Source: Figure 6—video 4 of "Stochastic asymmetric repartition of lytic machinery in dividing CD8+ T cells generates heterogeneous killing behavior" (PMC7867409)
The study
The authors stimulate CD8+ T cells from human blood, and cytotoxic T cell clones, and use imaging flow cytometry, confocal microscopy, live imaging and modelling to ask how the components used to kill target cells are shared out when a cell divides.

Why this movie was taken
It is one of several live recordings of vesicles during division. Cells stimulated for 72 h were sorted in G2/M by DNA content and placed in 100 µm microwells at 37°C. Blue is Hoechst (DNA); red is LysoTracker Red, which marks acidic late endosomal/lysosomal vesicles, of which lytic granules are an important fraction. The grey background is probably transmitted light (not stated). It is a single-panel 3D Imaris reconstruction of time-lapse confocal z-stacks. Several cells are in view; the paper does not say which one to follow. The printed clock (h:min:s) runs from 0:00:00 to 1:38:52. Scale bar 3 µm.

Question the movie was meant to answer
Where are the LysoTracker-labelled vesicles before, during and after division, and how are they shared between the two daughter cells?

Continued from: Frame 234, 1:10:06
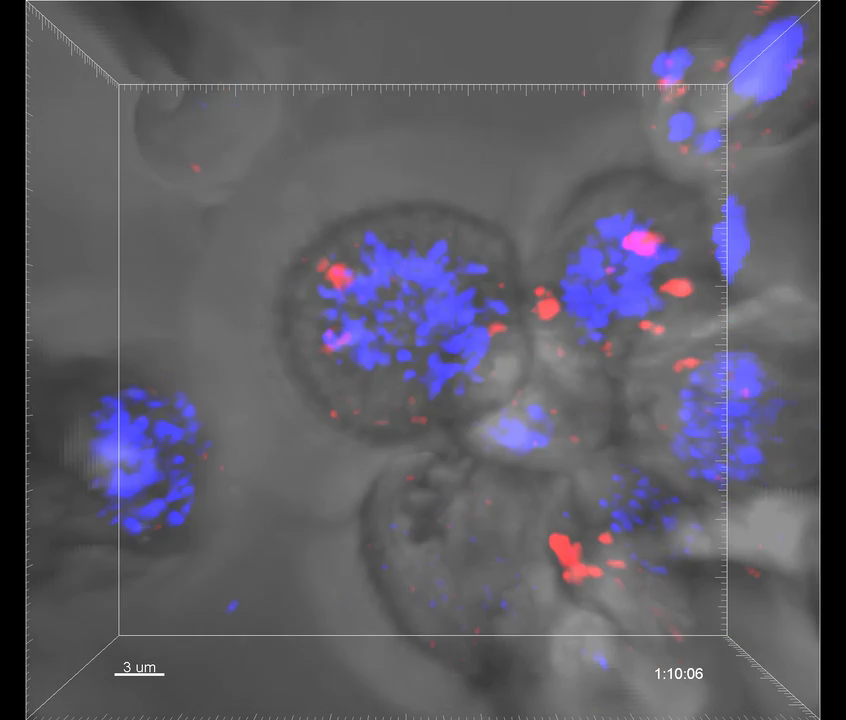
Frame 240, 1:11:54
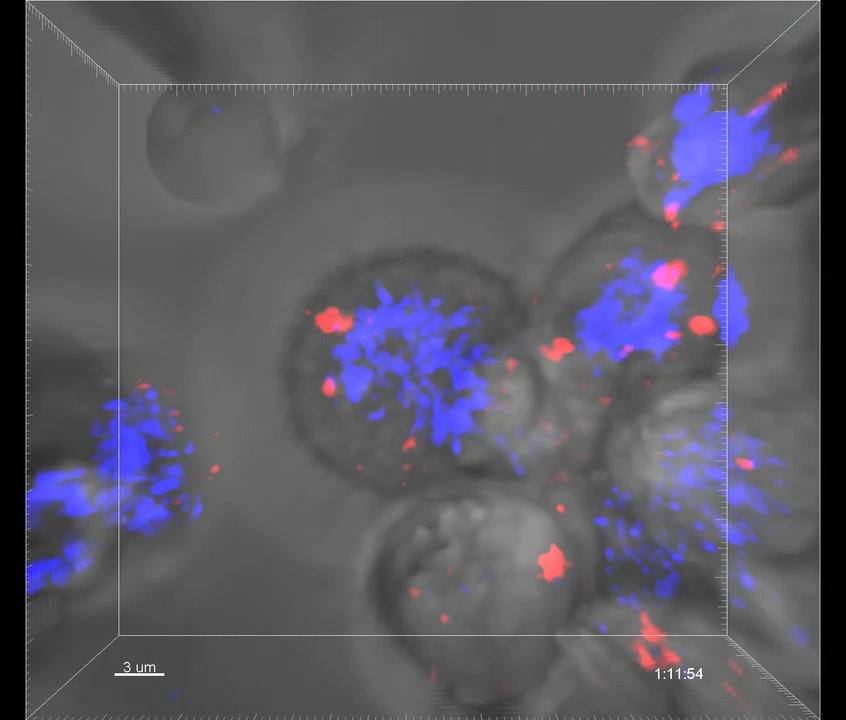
The second large T cell now looks more firmly in prometaphase. Its DNA stays condensed and ragged over another time step and tightens into a rounded array with a thinner centre, much like the first cell's ring, so a change of imaged depth is a less likely explanation. Its three main LysoTracker clusters keep their places: one at the border with the first cell, one overlapping the DNA edge, and one on the far side. Such large vesicle groups appear to move little here, perhaps because the interphase microtubule tracks have been rebuilt into a spindle.

The first cell has still not entered anaphase, about 38 min after mitosis became likely. Its rosette loosens into an open, partly C-shaped array, probably by tilting or incomplete alignment. Its two vesicle groups remain on the same flank, the larger one now fuller, with small spots elsewhere.

In the interphase group, the large vesicle mass gives way to two separate clusters; since the cells have shifted, I cannot tell whether it split or they belong to different cells.

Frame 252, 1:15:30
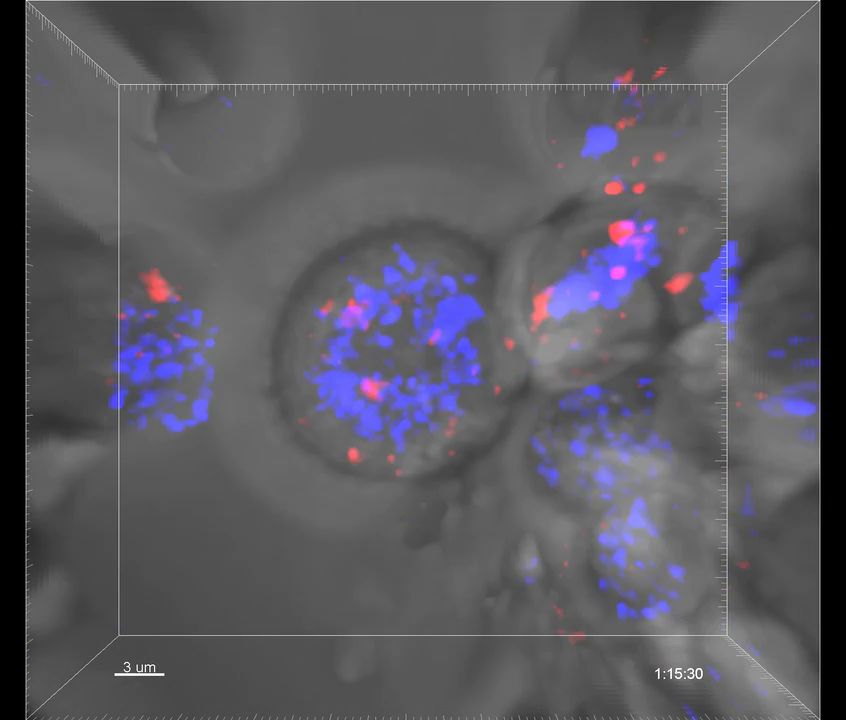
The second large T cell has probably aligned most of its chromosomes at the spindle equator. Its ringed DNA closes into a compact mass by 1:13:42, then narrows to an oblique band, as expected of a metaphase plate seen nearly edge-on, though a tilting prometaphase ring could look similar. Reaching this state within about 5 min of its apparent entry suggests that mitosis began earlier than I had noted. Its large LysoTracker clusters lie near the two ends of the band and to one side, with others overlapping it, probably in projection. Clusters at the plate's ends could still go to either daughter, while the one to the side may already be in one half.

The first cell remains before anaphase, about 41 min after mitosis became likely. Its chromosomes reopen into a broad ring, and its two main vesicle groups now overlie that ring, probably above or below it as the cell or spindle turns.

At 1:13:42 the suspected apoptotic cell shows several smooth, separate DNA balls, strongly supporting nuclear fragmentation.

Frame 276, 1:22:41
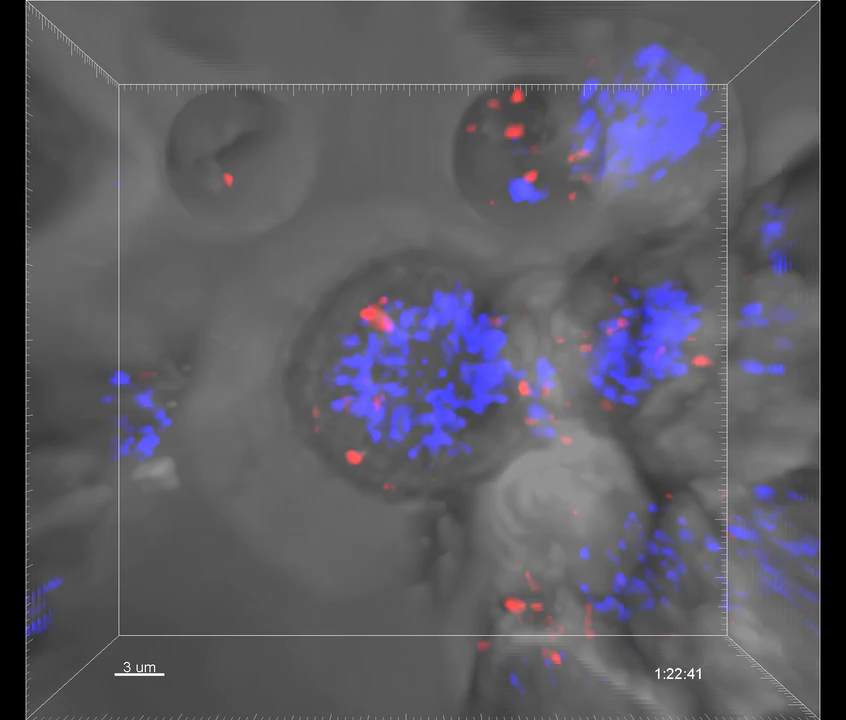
The second large T cell probably reaches metaphase, with no clear anaphase. Its chromosomes bend into a two-lobed array at 1:17:18, then form a compact band at 1:19:05 and a steeper one at 1:20:53, as a plate would if the spindle were rocking. By 1:22:41 the array looks like two bands with a thin gap. This could be the start of chromatid separation, but a tilted ring would look the same, and no furrow is visible. At 1:20:53 several large LysoTracker clusters lie on the side facing the first cell and fewer on the other, a plausible uneven split. They are no longer visible there by 1:22:41, having moved or left the imaged depth, so this does not settle inheritance.

The first cell keeps its rosette about 48 min after mitosis became likely. The spindle checkpoint may still be holding it, or imaging stress may be slowing it, since strong illumination prolongs mitosis in other human cells [PMC10620154]. Its two vesicle clusters are still clear at 1:17:18, give way to small spots at 1:19 to 1:21, and appear again on one flank by the end.

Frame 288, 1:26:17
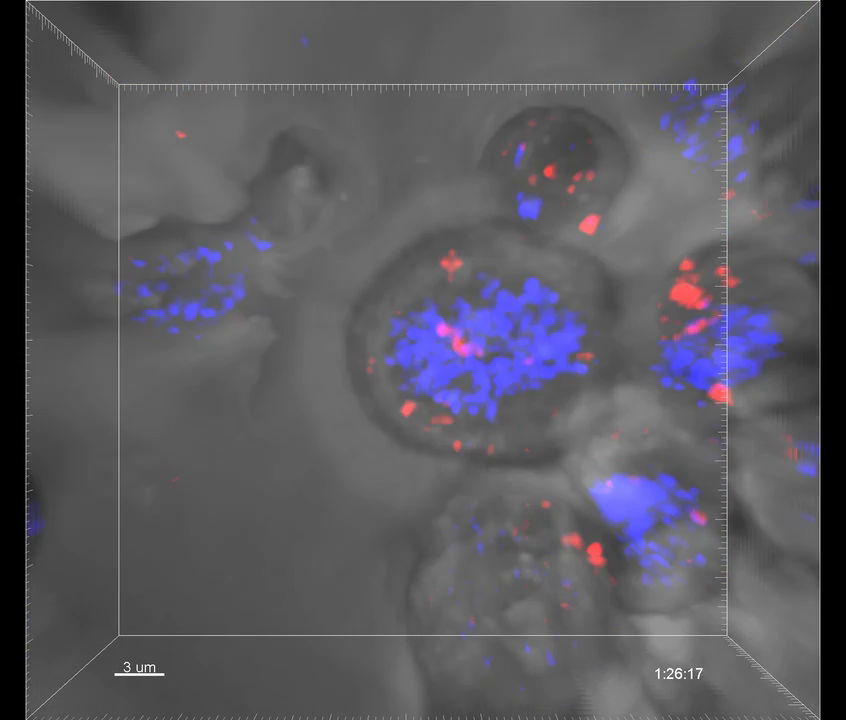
The second large T cell has not started anaphase: its two DNA bands merge into one mass by 1:24:29 and stay together, so the earlier gap was probably a tilted plate. Its large LysoTracker clusters return as a row on the side facing the first cell, then form a bigger mass with small spots by 1:26:17. They had therefore probably left the imaged depth or been hidden, not dispersed. At least one cluster sits across the DNA from this mass, so if the DNA is an oblique plate, the two halves hold visibly different loads. The cell now straddles the edge of the imaged volume, which makes that comparison incomplete.

The first cell's rosette fills in and becomes a compact, elongated mass, about 52 min after mitosis became likely. Its metaphase plate is probably tilting toward edge-on, perhaps with the last chromosomes aligning. Small vesicle groups lie on both broad sides of this mass, and a cluster overlies it, so both daughters could inherit some. No furrow is visible.

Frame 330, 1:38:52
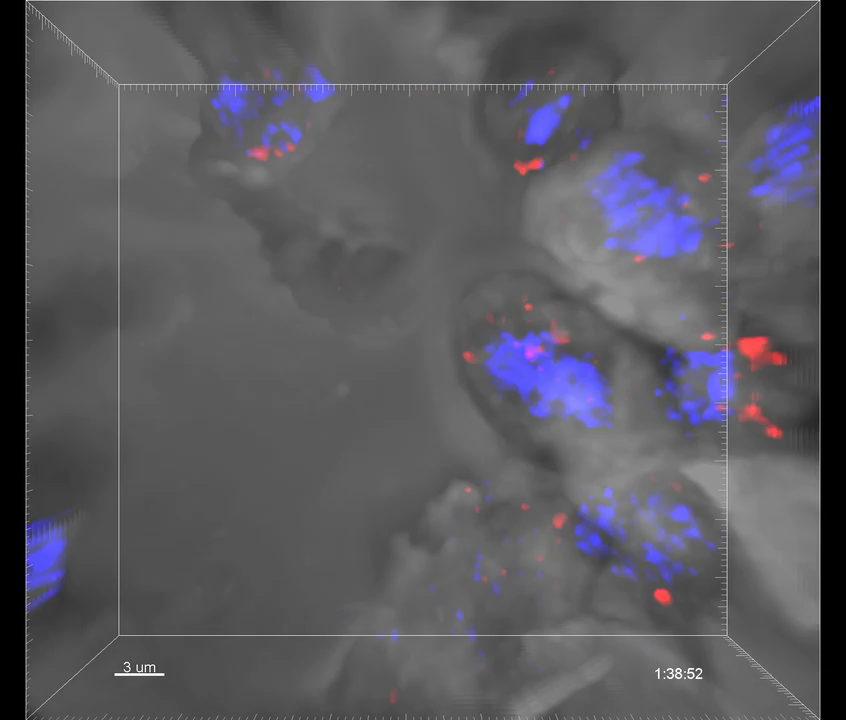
The first T cell finally divides. Its chromosomes form a clean edge-on metaphase plate at 1:28:05 and split into two parallel sets by 1:29:53, so the spindle checkpoint was probably satisfied about 55 min after mitosis became likely. By 1:31:40 the cell is pinched between the two sets, as expected of an actomyosin furrow, and by 1:33:28 two daughters are distinct, both with compact DNA.

At metaphase its acidic vesicles lie on both sides of the plate, but the largest group overlies one end. By 1:29:53 most of the signal already lies along the lower chromosome set. During furrowing, the brightest clusters sit between the sets near the cleavage zone, and at 1:33:28 bright clusters lie in the lower daughter, on the side facing its sister. The lower daughter holds about 70 to 85% of the visible LysoTracker signal at every time point from 1:33:28 to 1:38:52. This suggests unequal inheritance, perhaps from chance placement of a few clusters, though depth and the crowded upper daughter could hide vesicles.

Facing the sister does not last. By 1:37:04 the upper daughter's few vesicles overlie its DNA away from its sister, and the lower one has a second group at its far side. The second mitotic cell shows no clear anaphase; its large clusters stay mostly beside its DNA at the volume's edge.

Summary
Activated CD8+ T cells carry acidic vesicles, including lytic granules, that must be shared out at division. In interphase neighbours, vesicles group beside the nucleus or trail behind it as cells crawl, consistent with transport along microtubules to the centrosome. A large round T cell loses its one-sided grouping by about 18 min. Its chromatin clumps by 32 min and mitosis is likely by 34 min, when its vesicles move from over the DNA to the cell periphery. Its chromosomes then form bands, rings and rosettes (0:43–1:26), probably one array seen at changing angles as the spindle or cell turns. LysoTracker vesicles stay mostly outside the chromosomes, in a few peripheral clusters that shrink, regroup and shift. A clean metaphase plate appears at 1:28:05, chromatids separate by 1:29:53, the cell furrows by 1:31:40, and two daughters are distinct at 1:33:28. A second cell probably enters mitosis around 1:10 but shows no clear anaphase by 1:38:52. A third shows apoptotic-looking DNA balls.

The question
The movie answers this partly. Before division, vesicles are grouped on one side and then spread around and over the DNA (12–32 min). During mitosis they lie mostly peripherally, outside the chromosomes, in uneven clusters (0:34:09, 0:43:08, 1:01:07, 1:11:54). At metaphase they occupy both sides of the plate, with the largest group over one end (1:28:05); at 1:29:53 most lie along the lower chromosome set, and at 1:31:40 the brightest lie between the sets. Both daughters receive vesicles, but the lower holds about 70 to 85% of the visible signal from 1:33:28 to 1:38:52. This suggests unequal sharing without an obvious placement rule, perhaps by chance. The measure is rough: in a companion recording described as even, the apparent share also swings widely between time points. One completed division, limited depth and a crowded upper daughter cannot establish the exact inequality or its randomness.

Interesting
1. The first cell takes about 55 min from likely mitotic entry to anaphase while its chromosome array keeps changing orientation. A companion division filmed in the same way takes roughly 50 min and also shows a lasting chromosome ring, so slow mitosis may belong to this preparation rather than to this cell. Light stress, which prolongs mitosis in other human cells [PMC10620154], or unaligned chromosomes could explain it. Whole cells do turn here: the group rotates by roughly 60° between 32 and 34 min. I am fairly sure of the duration, less of true spindle rotation. Labelled centrosomes and kinetochores, with varied light dose, would test it.

2. The brightest clusters lie near the cleavage zone during furrowing, and signal faces the sister in both daughters at 1:35:16, but not in both by 1:37:04. In the companion division a large cluster lies on a daughter's outer flank at furrowing, so this is no fixed rule. Vesicles may be carried by midzone microtubules, or simply left in the space between chromosomes. Confidence is low. Tubulin and granzyme B or perforin labelling, with brief microtubule perturbation after anaphase onset, could separate these.

3. Mitotic cells keep a few large clusters rather than dispersing fully. Fewer independent units would make chance sharing more uneven, yet the companion cell described as sharing evenly also carries only a few large clusters, so where they lie must matter too. The clustering is clear, its consequence a guess. Cluster number and position before anaphase could be compared with daughter asymmetry across many cells, against a random-partition model.

